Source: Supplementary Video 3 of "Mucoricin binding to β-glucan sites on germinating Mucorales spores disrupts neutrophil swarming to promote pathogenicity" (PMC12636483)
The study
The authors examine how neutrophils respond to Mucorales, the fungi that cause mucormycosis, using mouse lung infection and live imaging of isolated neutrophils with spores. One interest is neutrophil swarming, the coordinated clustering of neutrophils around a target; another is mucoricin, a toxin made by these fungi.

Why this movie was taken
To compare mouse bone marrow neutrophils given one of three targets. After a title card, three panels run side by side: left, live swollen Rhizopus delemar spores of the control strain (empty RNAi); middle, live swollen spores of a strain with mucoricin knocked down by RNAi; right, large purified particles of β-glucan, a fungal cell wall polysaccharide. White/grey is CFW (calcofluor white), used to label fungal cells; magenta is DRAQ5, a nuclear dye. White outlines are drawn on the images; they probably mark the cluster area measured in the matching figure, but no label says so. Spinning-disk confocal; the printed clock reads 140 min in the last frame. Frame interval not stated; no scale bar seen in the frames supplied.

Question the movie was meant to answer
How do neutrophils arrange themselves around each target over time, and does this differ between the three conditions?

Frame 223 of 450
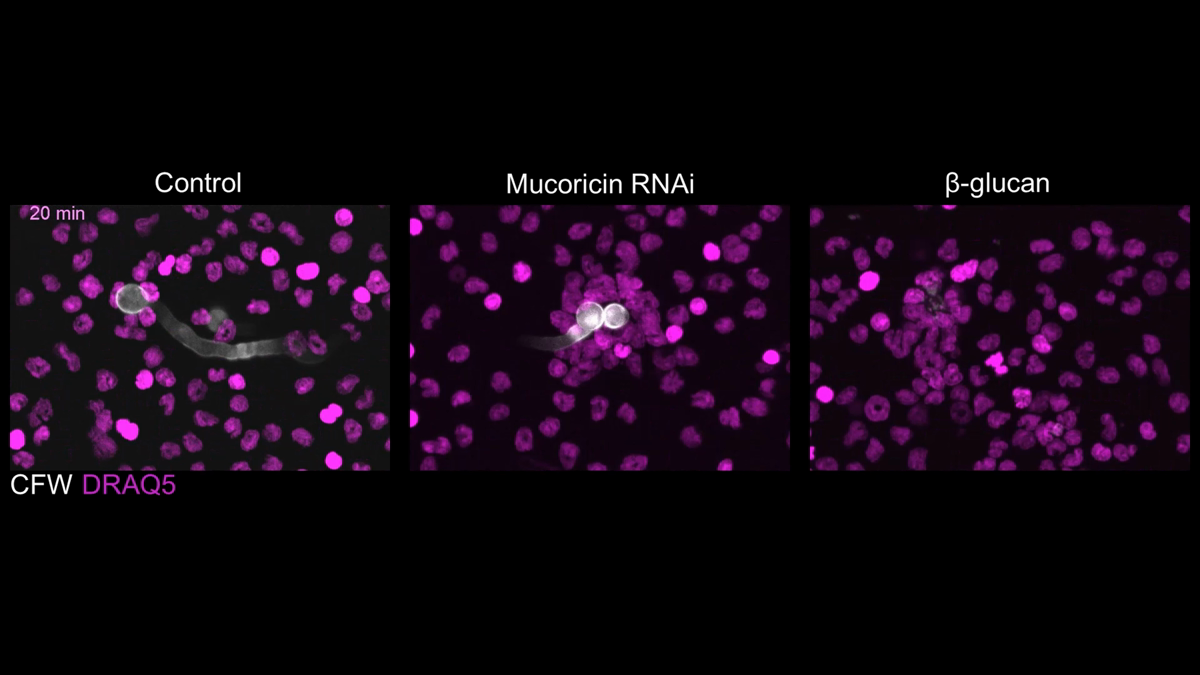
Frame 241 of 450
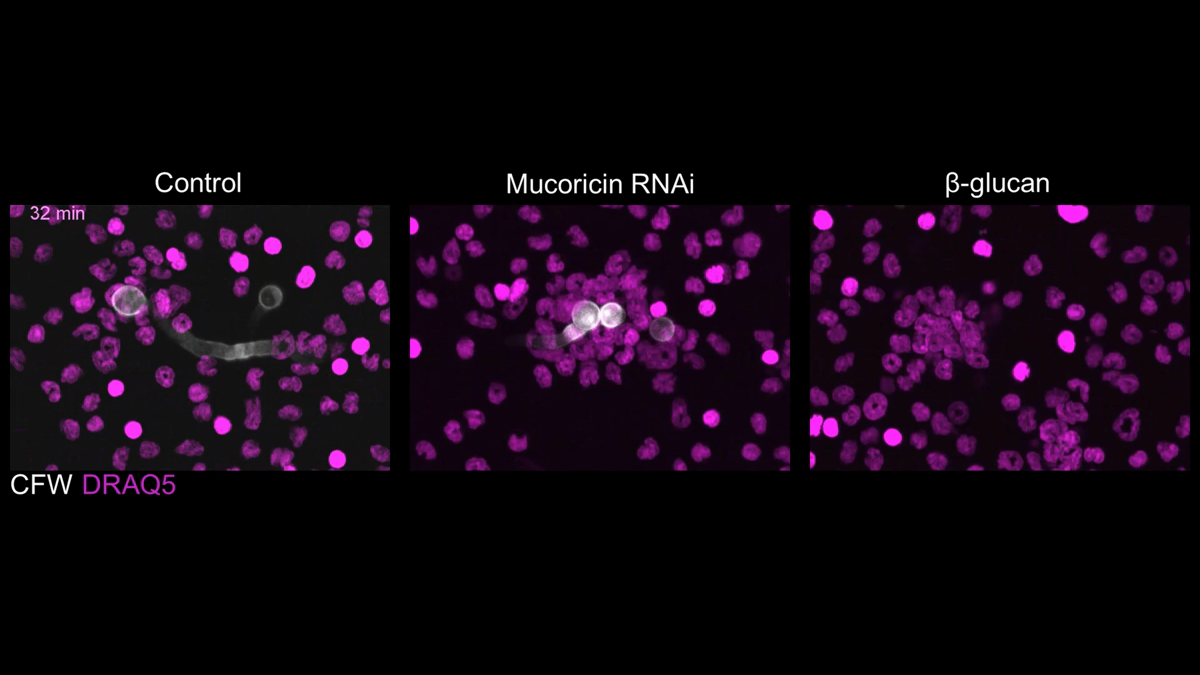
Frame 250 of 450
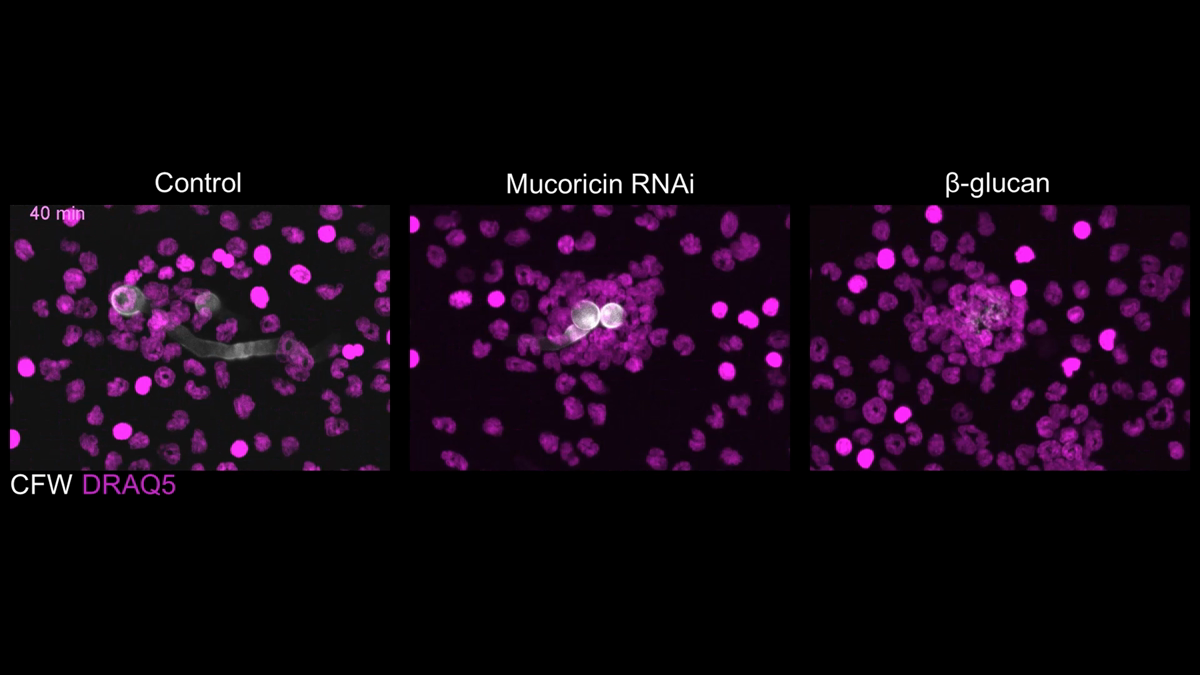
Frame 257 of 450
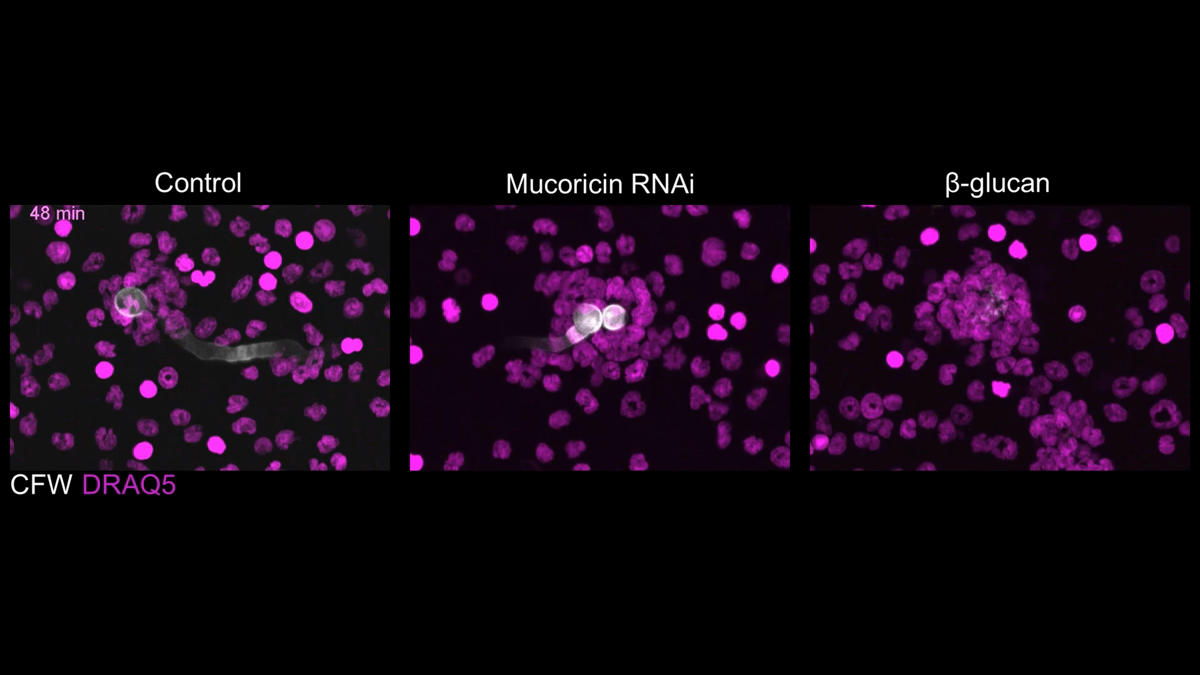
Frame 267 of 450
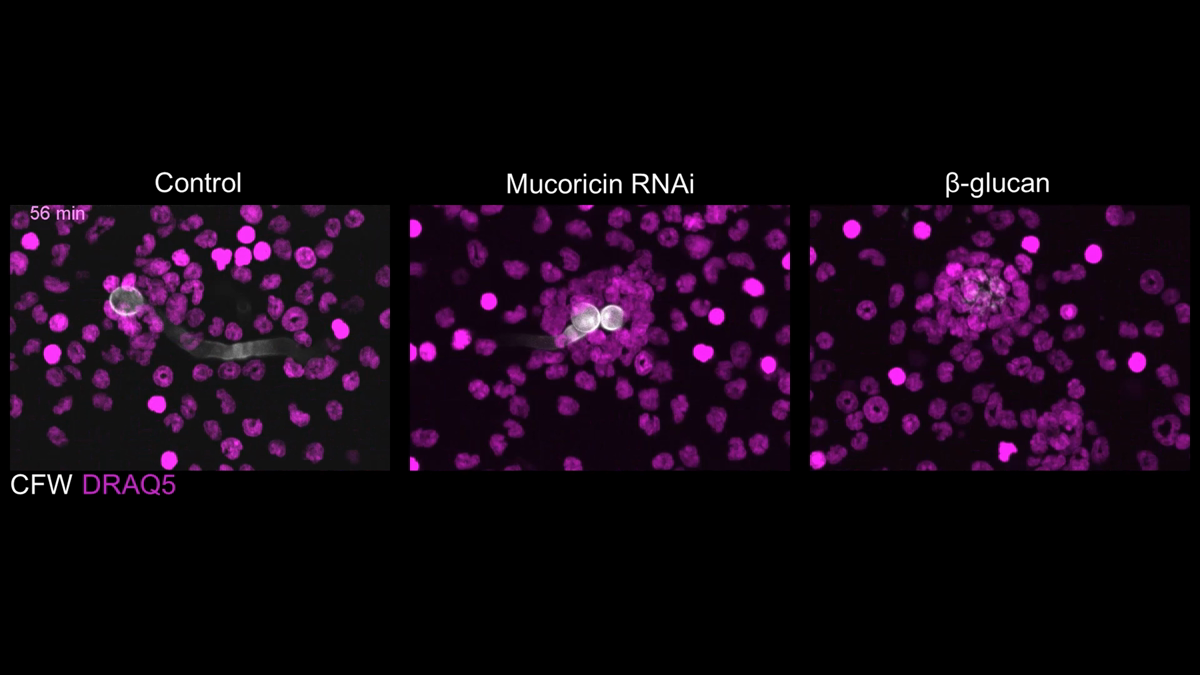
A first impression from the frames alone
Within the mucoricin-knockdown field, one spore unit draws the swarm and a neighbouring dim spore does not. Seen: neutrophils stay packed several deep around the CFW-bright, germinated pair, while the third spore (at the edge at 28-32 min, again from 100 min), with a thin dim rim and no visible germ tube, ends beside the pack without its own swarm. It is in the same field, with the same neutrophils, and labelled as the same strain. The main control spore also looks dimmer than the pair. Inference: wall state, germination stage or target size may set swarming as much as toxin level. Knockdown may also vary between spores. Focus could account for some of the dimness.

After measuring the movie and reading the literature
Loose dim spore lacks its own neutrophil swarm
In one field of toxin-knockdown fungus, neutrophils pack around a fixed, bright, sprouting spore pair, while a dimmer, round, similar-sized spore that moves about and leaves view for about an hour gathers no separate pack, a single contrast that fits known rules and cannot show why.

Neutrophils swarm when they meet a target too large or too stimulating to swallow. In the knockdown panel they pile around two touching Rhizopus spores, one with a germ tube, while a dimmer spore nearby gathers no pile of its own. The first reader suggested that wall state, stage or size may matter as much as the toxin. That cause was not measured here, and everything rests on one dim object in one field.

The contrast itself is real. In all 15 images where it could be measured, the dim spore has about 35% of the pair's calcofluor signal, with a sharp rim and no visible germ tube. At most two nuclei touch its far side. The same cover measurement picks up the pair's swarm easily (0.56-0.79 against 0.20-0.30 far away).

But it is not a clean comparison. The spore is loose: measured at 16 and 28-36 min, absent from 40 to 96 min, then back 58 px away and sliding along the swarm. It is somewhat brighter on return (about 60 against 48), so it may be a second spore or lie at another depth. The pair stays nearly still and is surrounded by 12-20 min. Single-spore diameter does not differ, although clumping does. The dim spore is also not ignored: nuclear cover on its far side was unusually high in 4 of 15 images, and the authors' outline encloses it at 120' in Fig S7. My touching-nuclei count merges cells within the pack, so it cannot prove that the authors' five-neutrophil rule was never met.

Brightness cannot be compared with the control panel, which has a different background. No other movie has this strain. In Video 1 only 14 of 87 detected spores lie inside drawn swarms, and brightness does not separate them. That crude count, with spores shown in green, suggests that unswarmed spores are common and speaks against brightness as a predictor.

The paper already argues that swelling, exposed beta-glucan and size trigger swarming. Size thresholds are known for Candida, and calcofluor staining rises as R. delemar germinates. Ordinary variation in stage and attachment is the likeliest account; competition from the first swarm is the main rival. The movie cannot separate them and says nothing about uneven knockdown. What remains is a caution that the representative fields behind Fig 4A are not evidently matched for stage or clumping. A useful test would score many fixed spores per strain, matched for diameter, with beta-glucan stained.

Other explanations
1. Competition from the first swarm (about 15%). For: that pack exists by 12-20 min, before the dim spore settles beside it at 108-140 min. Against: many free neutrophils remain. Untested.
2. Total target size or clumping (about 12%). For: two joined spores plus germ tube are larger than one; size thresholds are published for Candida clusters. Against: single spores of about 8 um swarm in Fig S5; diameters here are alike.
3. Depth or sampling (about 10%). For: it disappears and returns, its signal differs early to late, and part of a cluster could lie out of view. Against: sharp rim, dim in 15 of 15 images.
4. Uneven knockdown (about 3%). For: nothing measured. Against: retained toxin would predict attraction then death, not seen here, though no death dye is in this movie.

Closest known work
Nearest: PMC12636483 (opened, source). Same: swelling, beta-glucan and size set swarming; responses are scored per spore. Differs: treatments compared, not neighbouring spores in one knockdown field.
PMC7184738 (opened passages): large Candida clusters give sustained swarms, smaller ones variable swarms, scattered yeast none. Differs: human neutrophils, patterned Candida, no wall stain comparison.
PMC12256248 (opened passages): Candida hyphae are potent targets, with variation in the stretch before a swarm starts. Differs: Candida, human cells.
PMC6158513 (opened passages): CFW-available chitin rises during R. delemar germination. Differs: no neutrophils.
PMC5715954 (abstract only, not opened): immune response to Mucorales depends on spore stage.
Left as new: only the unreplicated side-by-side example in one field.

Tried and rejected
Blur as the sole cause of dimness: argued against by the sharp rim and steady diameter. Smaller diameter: rejected. Saturation: about 1%. CFW comparison between panels: abandoned, different background. Touching counts: first peak finder failed in the pack; watershed recount still merges packed nuclei, so only the outward counts are used. First Video 1 count discarded, drawn lines contaminated it; redone. Automatic control-spore fit: centre hit the search border before 100 min; diameters and ring cover not used. Control panel's second spore is also dim and mobile, with only a loose late ring, by eye only. Corrected on review: the distance moved during the absence is 58 px, not 70, and the pair shift is 12 px, not 10.

